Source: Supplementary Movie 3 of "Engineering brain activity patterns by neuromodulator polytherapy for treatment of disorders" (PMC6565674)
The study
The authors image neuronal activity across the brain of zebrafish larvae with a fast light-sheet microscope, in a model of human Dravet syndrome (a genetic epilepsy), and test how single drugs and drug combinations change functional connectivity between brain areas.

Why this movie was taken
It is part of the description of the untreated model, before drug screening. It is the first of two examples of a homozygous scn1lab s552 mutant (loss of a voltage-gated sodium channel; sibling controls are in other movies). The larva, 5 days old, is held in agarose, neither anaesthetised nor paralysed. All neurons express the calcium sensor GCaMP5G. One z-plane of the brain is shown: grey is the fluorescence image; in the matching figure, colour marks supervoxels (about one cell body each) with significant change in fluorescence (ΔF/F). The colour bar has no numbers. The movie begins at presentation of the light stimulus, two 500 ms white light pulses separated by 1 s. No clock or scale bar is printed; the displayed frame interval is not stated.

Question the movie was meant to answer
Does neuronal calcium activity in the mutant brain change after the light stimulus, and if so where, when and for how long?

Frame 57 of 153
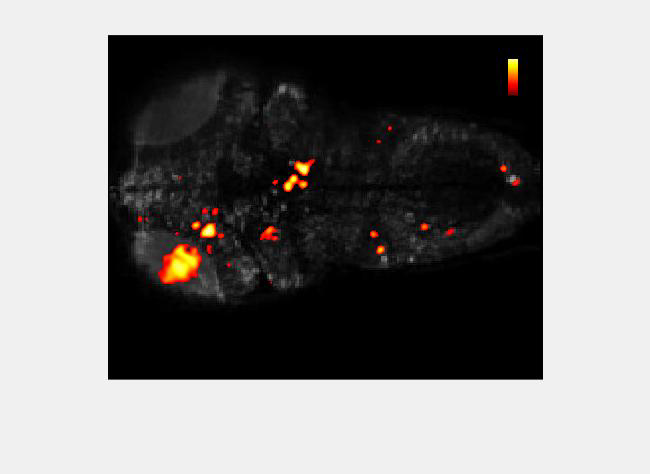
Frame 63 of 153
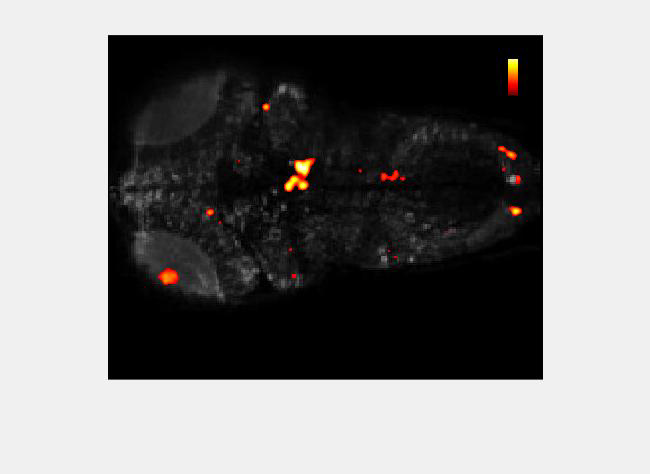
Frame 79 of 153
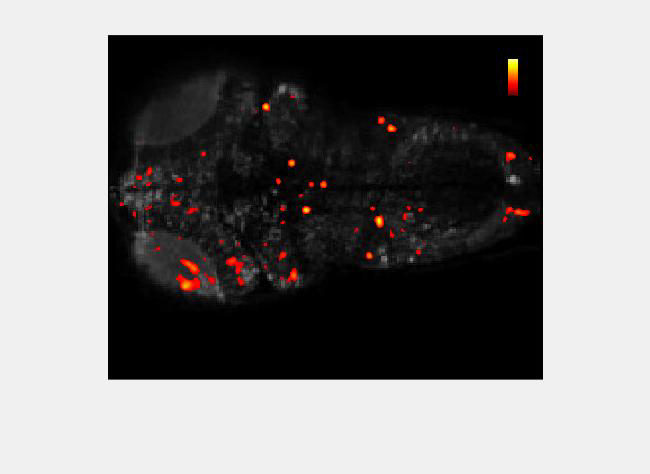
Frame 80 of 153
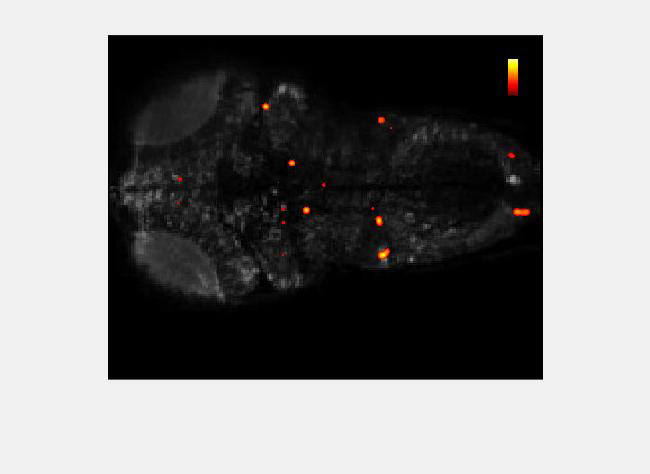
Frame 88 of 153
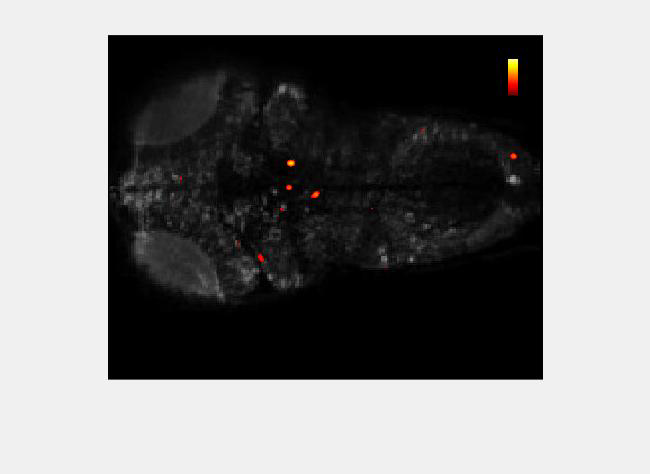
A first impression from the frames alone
The lateral hindbrain group may fire as a slow rhythm, about every 8 to 10 frames. Seen: this region is marked near frames 57, 66, 74, 83, 91, 99, 109, 117, 127, 139 and 148 (combining the notes and the sheets). It is blank or nearly blank at 70, 87-88, 105 and 144. Until 127 the gaps are about 8-10 frames. The notes called it recurrent but not rhythmic. The opposite side sometimes joins. Established: larval hindbrain contains slow oscillators, including one that paces saccades and normally alternates between sides. Inference: sodium-channel loss may leave a pacemaker or local burst-recovery cycle running with both sides loosely in phase. Cautions: small extra flares (61, 79-80, 113) and choice of peaks could create apparent regularity, and the frame interval is unknown.

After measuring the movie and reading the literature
Side-of-hindbrain flares recur, but no proven rhythm
A small patch at the side of one mutant zebrafish larva's hindbrain flares at least 13 times, but the apparent beat covers only seven of those flares and such a run is not unusual once all places where it could have been noticed are counted.

The tests that a rhythm needs did not come out for it. Over the whole stretch after the seizure, autocorrelation at 8-10 frames (p=0.13-0.17), vector strength (p=0.25) and interval regularity (p=0.16-0.21) do not beat chance. In the same plane, 66 of 115 windows have a stronger 8-10-frame autocorrelation. Raw traces and eye or tail tracking do not exist for this file.

What is seen is modest but real. A patch at the outer edge of one side of the hindbrain flares 13 times after frame 50, with blank frames between. Seven of the 13, frames 73 to 127, fall 8 or 10 frames apart. For this patch alone that is unusual (p=0.008-0.014), but allowing for the 115 places where it could have been noticed, p is 0.255. 

The display encourages the impression. The grey picture is effectively a still, and after frame 50 nearly all local peaks fall on odd frames (27,348 pixels against 1,410), so every second frame is in effect interpolated. The 'period' is 4-5 real samples, and rhythm-free surrogates give flares 7.5 frames apart anyway. The seven events also share few pixels.

Some measurements speak against my reading. In the second mutant, the matching patch shows an 8-frame autocorrelation (p=0.02-0.05, uncorrected) and fairly even spacing, though the evenness is lost in 3 of 5 regions tried. A simulated jittered clock is detected only 56-63% of the time. A weak or brief rhythm therefore remains possible, about 20%. The sibling films cannot settle it: both replay part of themselves.

The two sides rise together in this larva (r=0.55, largest shifted value 0.26; both halves), although peak times alone coincide no more than chance (10 of 13 within a sample, 9.5 expected). This is opposite to the known saccade oscillator, whose sides alternate. It holds in one of two mutants and, weakly, one of two siblings, so it cannot be tied to the mutation. Shared motor drive or movement is an untested guess.

The paper plots no such trace: Fig. 2 has stills, Supplementary Figs. 3 and 5 forebrain recordings, Fig. 4 and Supplementary Fig. 6 connectivity only. Brief hindbrain transients in hyperexcitable larvae are known. My reading, about 75% likely: irregular flares that look rhythmic through sampling and selection.

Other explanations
1. A true local or burst-recovery rhythm, weak or short-lived, about 20%. For: 7 of 13 flares even; core ROI p=0.011; mutant 2's 8-frame autocorrelation. Against: scan-corrected p=0.255, ROI-dependence in both mutants, early and late flares off beat. 
2. The known hindbrain (saccade) oscillator, about 2%. Against: its two sides alternate (r=-0.43), about 20 s, mainly rhombomeres 1-3; here r=+0.55 and the site is at the outer edge. Frames cannot be converted to seconds, so period cannot be compared. 
3. Movement, as motor-related activity or edge flicker: compatible with the best explanation, contribution untested. For: unparalysed larva, bright edge cells. Against global motion only: correlation with the rest of the plane -0.09. Drift cannot be measured because the grey layer is effectively static. 
4. Looped footage: rejected for this movie (no similar pairs >0.9 at lag >=12), while the same test finds the repeats in both sibling movies.

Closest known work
Nearest, PMC5608914 (opened at passages): self-oscillating hindbrain population pacing saccades; same: recurring bilateral hindbrain activity; differs: mainly rhombomeres 1-3, alternating sides, about 20 s. 
PMC6424556 (opened at passages): frequent short calcium transients limited to cerebellum and hindbrain in 4-AP larvae; same: brief local hindbrain flares in hyperexcitable larvae; differs: drug model, no lateral rhythm in passages read. 
PMC6134141 (opened at passages): bilaterally paired hindbrain groups active with stimuli or swimming, GCaMP5G; differs: restrained larvae without seizures, stimulus-driven. 
PMC6829503 (opened at passages): scn1Lab-depleted larvae, recurrent massive synchronous calcium events imaged in tectum. 
PMC4841782, PMC8260785 (not opened; abstracts). 
Left as new if true: only an in-phase, lateral, evenly spaced flare train in this mutant, which is not established here.

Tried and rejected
Looped footage in this movie: not found. Global motion as sole cause: not favoured. Fixed cell group: not supported. Antiphase oscillator: contradicted by zero-lag r=+0.55. Mutant-specific in-phase coupling: mutant 1 yes, mutant 2 no, sibling 1 weakly, sibling 2 no. Left-right correlation is not unique to this patch: the medial pair gives 0.33 and the caudal pair 0.15. ROI scan: 5 of 115 windows reach CV <=0.12, all overlapping this site, but scan-corrected p=0.255. Positive control: 56-63% detection, so the negative is moderate.

